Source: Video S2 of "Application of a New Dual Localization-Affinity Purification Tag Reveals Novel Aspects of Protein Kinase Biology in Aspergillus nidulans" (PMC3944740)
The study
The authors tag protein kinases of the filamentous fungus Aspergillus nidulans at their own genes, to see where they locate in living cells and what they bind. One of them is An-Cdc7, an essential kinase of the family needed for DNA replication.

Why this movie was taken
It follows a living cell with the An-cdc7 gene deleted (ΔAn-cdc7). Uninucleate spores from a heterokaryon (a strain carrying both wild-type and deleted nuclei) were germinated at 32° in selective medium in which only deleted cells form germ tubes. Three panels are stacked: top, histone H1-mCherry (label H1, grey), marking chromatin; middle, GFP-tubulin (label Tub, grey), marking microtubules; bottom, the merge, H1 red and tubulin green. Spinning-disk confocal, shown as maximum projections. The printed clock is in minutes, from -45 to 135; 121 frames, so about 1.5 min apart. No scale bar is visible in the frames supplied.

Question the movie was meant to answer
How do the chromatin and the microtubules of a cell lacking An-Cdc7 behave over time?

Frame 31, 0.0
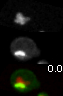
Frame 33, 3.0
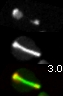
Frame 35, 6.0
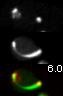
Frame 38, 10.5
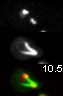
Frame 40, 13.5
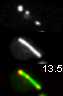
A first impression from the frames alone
Apparent anaphase is undone: separated chromatin is scattered along the spindle, then gathered at the poles again. Seen: the spindle forms at 0.0 and separates two unequal H1 groups by 3.0, with no sustained short-spindle stage. The groups approach by 10.5 and re-separate by 13.5. At 15.0 they spread into about six or seven spots from pole to pole, and 1.5 min later they are mostly at the poles. Established: replicated sisters held by cohesin resist spindle pulling, whereas single-kinetochore chromosomes cannot bi-orient; budding yeast depleted of Dbf4 undergoes a reductional anaphase. Inference: unreplicated chromosomes repeatedly detach and change poles while error correction and the checkpoint remain active. The 15.0 to 16.5 step, with poleward movement and rapid elongation together, may be the first real anaphase trigger, so the earlier movements would be pseudo-anaphase.

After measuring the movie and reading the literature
Unreplicated chromosomes wander back along the spindle
In one fungal cell that divides without copying its DNA, chromatin that had gathered at the two spindle ends spread back along the spindle once and gathered again in different proportions; the authors already describe the spread, and nothing in the movie can show that the regathering was the first real anaphase.

A cell that enters mitosis without copying its DNA has no sister chromatids to pull apart. What can be tested here is where the chromatin goes; kinetochore attachment, checkpoint and APC timing cannot be tested, and no other movie of the paper shows this experiment. Everything below is one cell, and the scatter is one episode in the first of its two mitoses. The second mitosis shows no such line of spots.

That episode is real. The spindle grows from 9 to 27 px in 3 min and chromatin splits into two unequal groups at its ends. From 3 to 9 min only 3-9% lies in the middle half of the spindle. By 13.5 min 29% does, and by 15.0 min 48%, as at least five or six spots on a straight spindle; a frame later 13%. The tube-side share goes from 23% to 39% to 56%, stable to background choice. Duplicate frames and misregistration are ruled out. The new share may not last: the right-hand share swings between 31% and 75% at 24-28.5 min, when pole identity is lost and measured H1 drops.

Other parts need narrowing. The 'approach' at 10.5 min has two readings: poles nearing each other, or a folded spindle with one chromatin group in mid-spindle and a bare pole (21% or 37% in the middle half). Regathering at 16.5 is incomplete. Elongation then is no first: 37.5 px matches 37.8 px at 6.0 min. A longer spindle, 50-59 px with nearly empty middle, appears only after 18 min. That could be an anaphase-like change, but nothing here dates anaphase, and the proposed 15.0-16.5 trigger is not supported.

The best explanation is the ordinary one: chromosomes without sisters cannot bi-orient, and wander during a checkpoint-delayed mitosis. The movement is seen; its cause is inferred. I also tried a link between spindle shape and chromosome release, and dropped it: a straight spindle at 3.0 min has an empty middle.

The authors already say this. Their text describes the uneven masses, the spread of apparently eight unreplicated chromosomes, random segregation and checkpoint arrest; Figure 8D marks the frames; Supplementary Figure S3E prints every time point, with the legend 'the DNA moves back along the spindle'. Elsewhere, yeast lacking Cdc6 or Dbf4 elongates spindles without replication and fission yeast meiotic centromeres oscillate between poles. What remains new is a pair of measurements from one cell.

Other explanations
(a) Projection, folding or pole approach for the 10.5 step: spindle geometry is certainly changing, but whether chromatin also moved is undecided (middle half 0.21 or 0.37 by reading); about even. It cannot explain 15.0, when the spindle is one straight 30.5 px line. (b) Spindle collapse and rebuilding releases and re-collects chromosomes at 10.5-15: 20% as contributor; the second arm shrinks 17 to 11 px then disappears. (c) Stretched or tangled chromosome arms rather than whole chromosomes moving: 10%; spots are unresolved. (d) Real early anaphase at 0-9 min, later undone: 20%; bright half-spindles with a dim middle at 4.5-9.0 look anaphase-like, and without cohesion shape cannot date anaphase. (e) Partial replication: 5%; the paper's flat H1 argues against bulk replication. (f) Display or frame artefact: under 3% for the scatter; polar peaks clip in up to 10 pixels, so shares are approximate.

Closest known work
Nearest: PMC3944740 (opened), the source: same cell, frames, movement and explanation; left as new is only the measured share change and the spindle lengths. PMC3591445 (opened): same group; An-cdc7 deletion enters mitosis unreplicated, ~24% mitotic cells, often monopolar spindles; no such time-lapse in the passages read. PMC8699587 (opened, review): budding yeast without Cdc6 or Dbf4 elongates spindles unreplicated, citing Piatti 1995 and Severin 2001 (originals not opened). PMC8061696 (opened): fission yeast meiosis I centromeres oscillate between poles, also without chiasmata; Mad2 and Aurora B correction; different division and chromosomes. PMC2964898 (opened): cohesion loss re-engages the checkpoint in budding yeast unless Cdc14 acts; not this movement. PMC3584997 (opened, searched words absent): abstract reports spindle elongation in cohesin mutants.

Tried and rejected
Dropped after checking: a link between spindle shape and chromosome release. The straight 26.9 px spindle at 3.0 min has only 0.07 of H1 in its middle half, while the straight 30.5 px one at 15.0 has 0.48. Withdrawn: that the 10.5 approach is only geometry, because the folded reading puts 0.37 of H1 mid-spindle. Replaced: skeleton lengths broke on curves; least-cost paths short-cut at 19.5-22.5 and were redone through waypoints, lengths and H1 shares both. Not used: two-cluster shares (ambiguous identity); microtubule texture (contaminated by spindle edges); interphase larger-mass share 0.71 then 0.81 (unstable). H1 sum falls to about 60% at 25.5-27.0 although the paper plots it flat: unexplained, perhaps projection or clipping. M2 short spindles, 12-14 px at 108-112.5 and 20 px at 114, show the method sees a held spindle. Ten searches found no closer open paper.

